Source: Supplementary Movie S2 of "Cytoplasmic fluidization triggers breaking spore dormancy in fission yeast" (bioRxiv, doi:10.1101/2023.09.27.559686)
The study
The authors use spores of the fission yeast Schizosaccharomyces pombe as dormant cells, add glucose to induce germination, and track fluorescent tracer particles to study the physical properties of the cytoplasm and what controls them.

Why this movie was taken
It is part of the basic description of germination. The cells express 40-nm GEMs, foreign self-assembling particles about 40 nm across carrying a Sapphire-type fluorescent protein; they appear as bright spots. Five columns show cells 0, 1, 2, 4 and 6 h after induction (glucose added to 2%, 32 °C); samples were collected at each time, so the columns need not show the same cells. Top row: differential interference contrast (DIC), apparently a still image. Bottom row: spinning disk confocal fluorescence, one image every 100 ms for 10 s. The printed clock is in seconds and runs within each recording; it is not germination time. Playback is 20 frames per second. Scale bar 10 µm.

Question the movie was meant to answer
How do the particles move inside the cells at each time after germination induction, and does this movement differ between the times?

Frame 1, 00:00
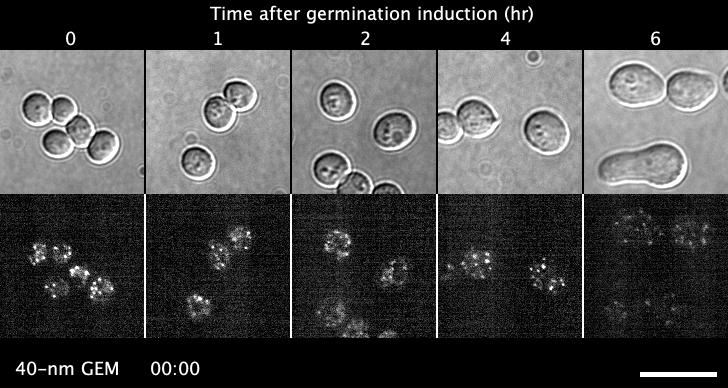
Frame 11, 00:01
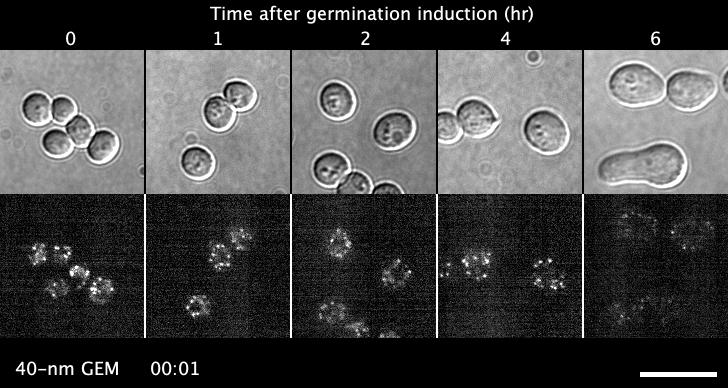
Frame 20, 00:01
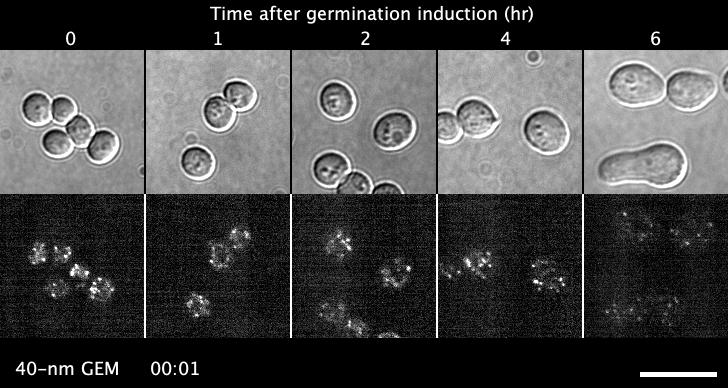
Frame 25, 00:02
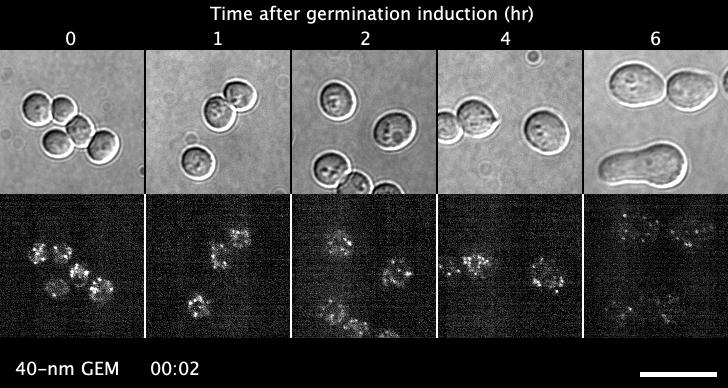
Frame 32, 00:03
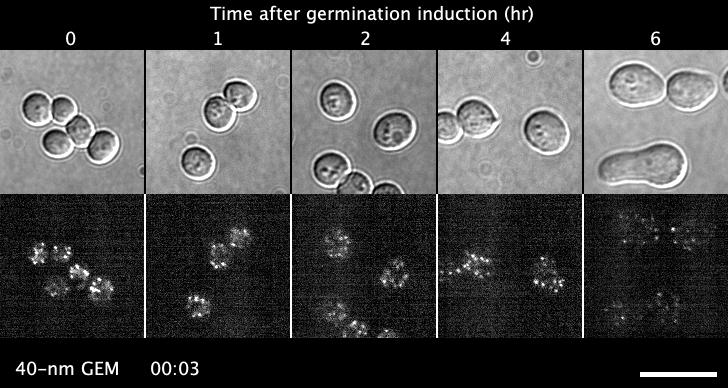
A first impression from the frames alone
Cytoplasm loosens before the cell visibly swells. Seen: the 1 h cells are still compact and rounded in DIC, about the size of the dormant spores, yet their GEM patterns change over roughly half a second, while most 0 h spots can be followed for seconds. Inference: much of the relative gain in mobility comes before visible growth, so dilution by large-scale swelling is unlikely to be its only cause. Loss of trehalose, a small water uptake below DIC resolution, a pH change, depolymerisation of an assembled state or metabolic stirring could each contribute. The 1 h particles also make local steps without wide exploration, suggesting a partly released state rather than a simple fast/slow switch.

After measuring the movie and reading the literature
Spore interior loosens before the spore visibly grows
One hour after glucose is added, 40-nm particles in three of three fission yeast spores move about seven to ten times more freely than in eight dormant ones although the cells are hardly bigger; the source paper already measures this and ties it to trehalose breakdown.

A dormant fission yeast spore holds its 40-nm particles almost still. The first reader saw that one hour after glucose this hold has loosened, although the cells still look like spores, and inferred that swelling cannot be the whole reason.

What the movie cannot do comes first: it compares different cells, and no spore is followed from rest to 1 h. Within that limit the pixels agree. In 8 of 8 dormant cells the particle pattern after half a second is at least 90% like itself; in 3 of 3 cells at 1 h it has dropped to 63-73%. Tracking gives a seven- to tenfold gain without overlap. Making the 0 h cells dimmer and noisier does not imitate it, nor do the particles move together as in a drifting or turning cell.

The size half is looser. DIC outlines put the 1 h cells 8-19% above dormant cells in area, depending on which dormant cells are counted, and one of three comparisons reaches p = 0.03. A small enlargement is therefore possible, but it is small beside the change in mobility. By 2 h, 3 of 3 cells are plainly larger.

The reader's further idea was local steps without wide exploration. I first dismissed it because steps are near Gaussian and the exponent falls within the 2-4 h range. Simulation spoke against me: particles diffusing freely at that speed in a spore-sized shell would erase their pattern within 10 s, but the 1 h cells keep 27-52% of it, and the two 4 h cells only 14%. Limiting each particle to about 0.6 um reproduces the 1 h values. True confinement is plausible, not shown; uneven cell geometry could do part of it.

The main finding is not new. The paper reports a sevenfold rise in the first hour, citing this movie, and notes that it begins before the bright-to-dark change. It finds no increase of cytoplasmic area at 1 h in more than 500 cells per time and says in the abstract that volume increase is not required. It tests particle brightness, translation, cytoskeleton, glycolysis, PKA mutants and trehalase loss, and makes trehalose breakdown through PKA and Ntp1 the main requirement. It adds that trehalose as a plain thickener is too weak. A later review repeats the timing; in budding yeast larger particles stay slow for two hours.

Two narrow questions remain: whether slight water uptake helps, and whether 40-nm particles at 1 h are still confined over seconds. The finding is real and its reading sound, and it belongs to the source paper.

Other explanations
1) Small water uptake. For: my outlines allow 11-33% volume; the phase bright-to-dark change comes at about 1 h (Fig 1E); near jamming a small dilution could act strongly (inference). Against: mNeonGreen area (>500 cells per time) is not larger at 1 h and mobility rises before the bright-to-dark change. Main cause 0.1, contributor 0.4. Needed test, not possible here: volume and tracks in one spore.
2) Change in the particles. Against: GEM brightness unchanged to 2 h (Fig 3A-B). 0.03.
3) Metabolic or cytoskeletal stirring. Against: 2-DG, LatA and TBZ/CBZ leave most of the first-hour rise (Fig 3H-I); neighbours do not move together. The authors could not separate passive from active motion. 0.05.
4) pH. Not measured in what I read; in budding yeast the motion lags behind pH (PMC10118125). Contributor 0.3.
5) Drift, spin, bleaching, contrast: excluded by checks. <0.02.
6) Reader's 'partly released' state (local steps, little exploration). I had rejected this and the test came out against me. Free diffusion at matched speed does not give the 1 h readouts; limiting each particle to a 0.6 um radius does (Cinf 0.35-0.46, half-to-half 0.53-0.74, exponent 0.76, against measured 0.27-0.52, 0.50-0.71, 0.75-0.78). Up to six obstacles or 10-20% slow particles do not reach it. Against: few simulated runs, simple geometry; the 4 h cells also have exponents of 0.71 and 0.94 and 7-9% slow track time, so only the lasting pattern sets 1 h apart; uneven real cell shape could add to it. Step sizes are near Gaussian (excess 0.26-0.31), so no sign of two populations. Probability of real confinement over seconds 0.45.

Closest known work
Nearest: source preprint 10.1101/2023.09.27.559686 (opened): same movie, result and conclusion, with mutants and area data; left as new is only the possible confinement of GEMs at 1 h. PMC12109108 (opened, passages): review that restates the rise within an hour before the bright-to-dark change, with swelling at 4 h. PMC10118125 (opened, passages): budding yeast spores; uNS motion stays low for the first 2 h although trehalose drops >55% and pH rises in the first hour; other species, larger particle. PMC10121016 and PMC10027447 (not opened, abstracts seen): primer on that paper; GEM heterogeneity in fission yeast cells.

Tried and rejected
First DIC outline fit diverged for larger cells and was replaced. Drift, rotation, contrast loss and saturation as sources of the 1 h change. A two-population 1 h state: not found. My own first reading, that nothing marks the 1 h state except speed, was rejected by simulation. Lasting-pattern values at 2 h were not used because that panel has a fixed background pattern. Step statistics for vegetative cells failed (tracks too short) and 6 h cells were not tracked. A search on filamentous fungi found nothing closer.

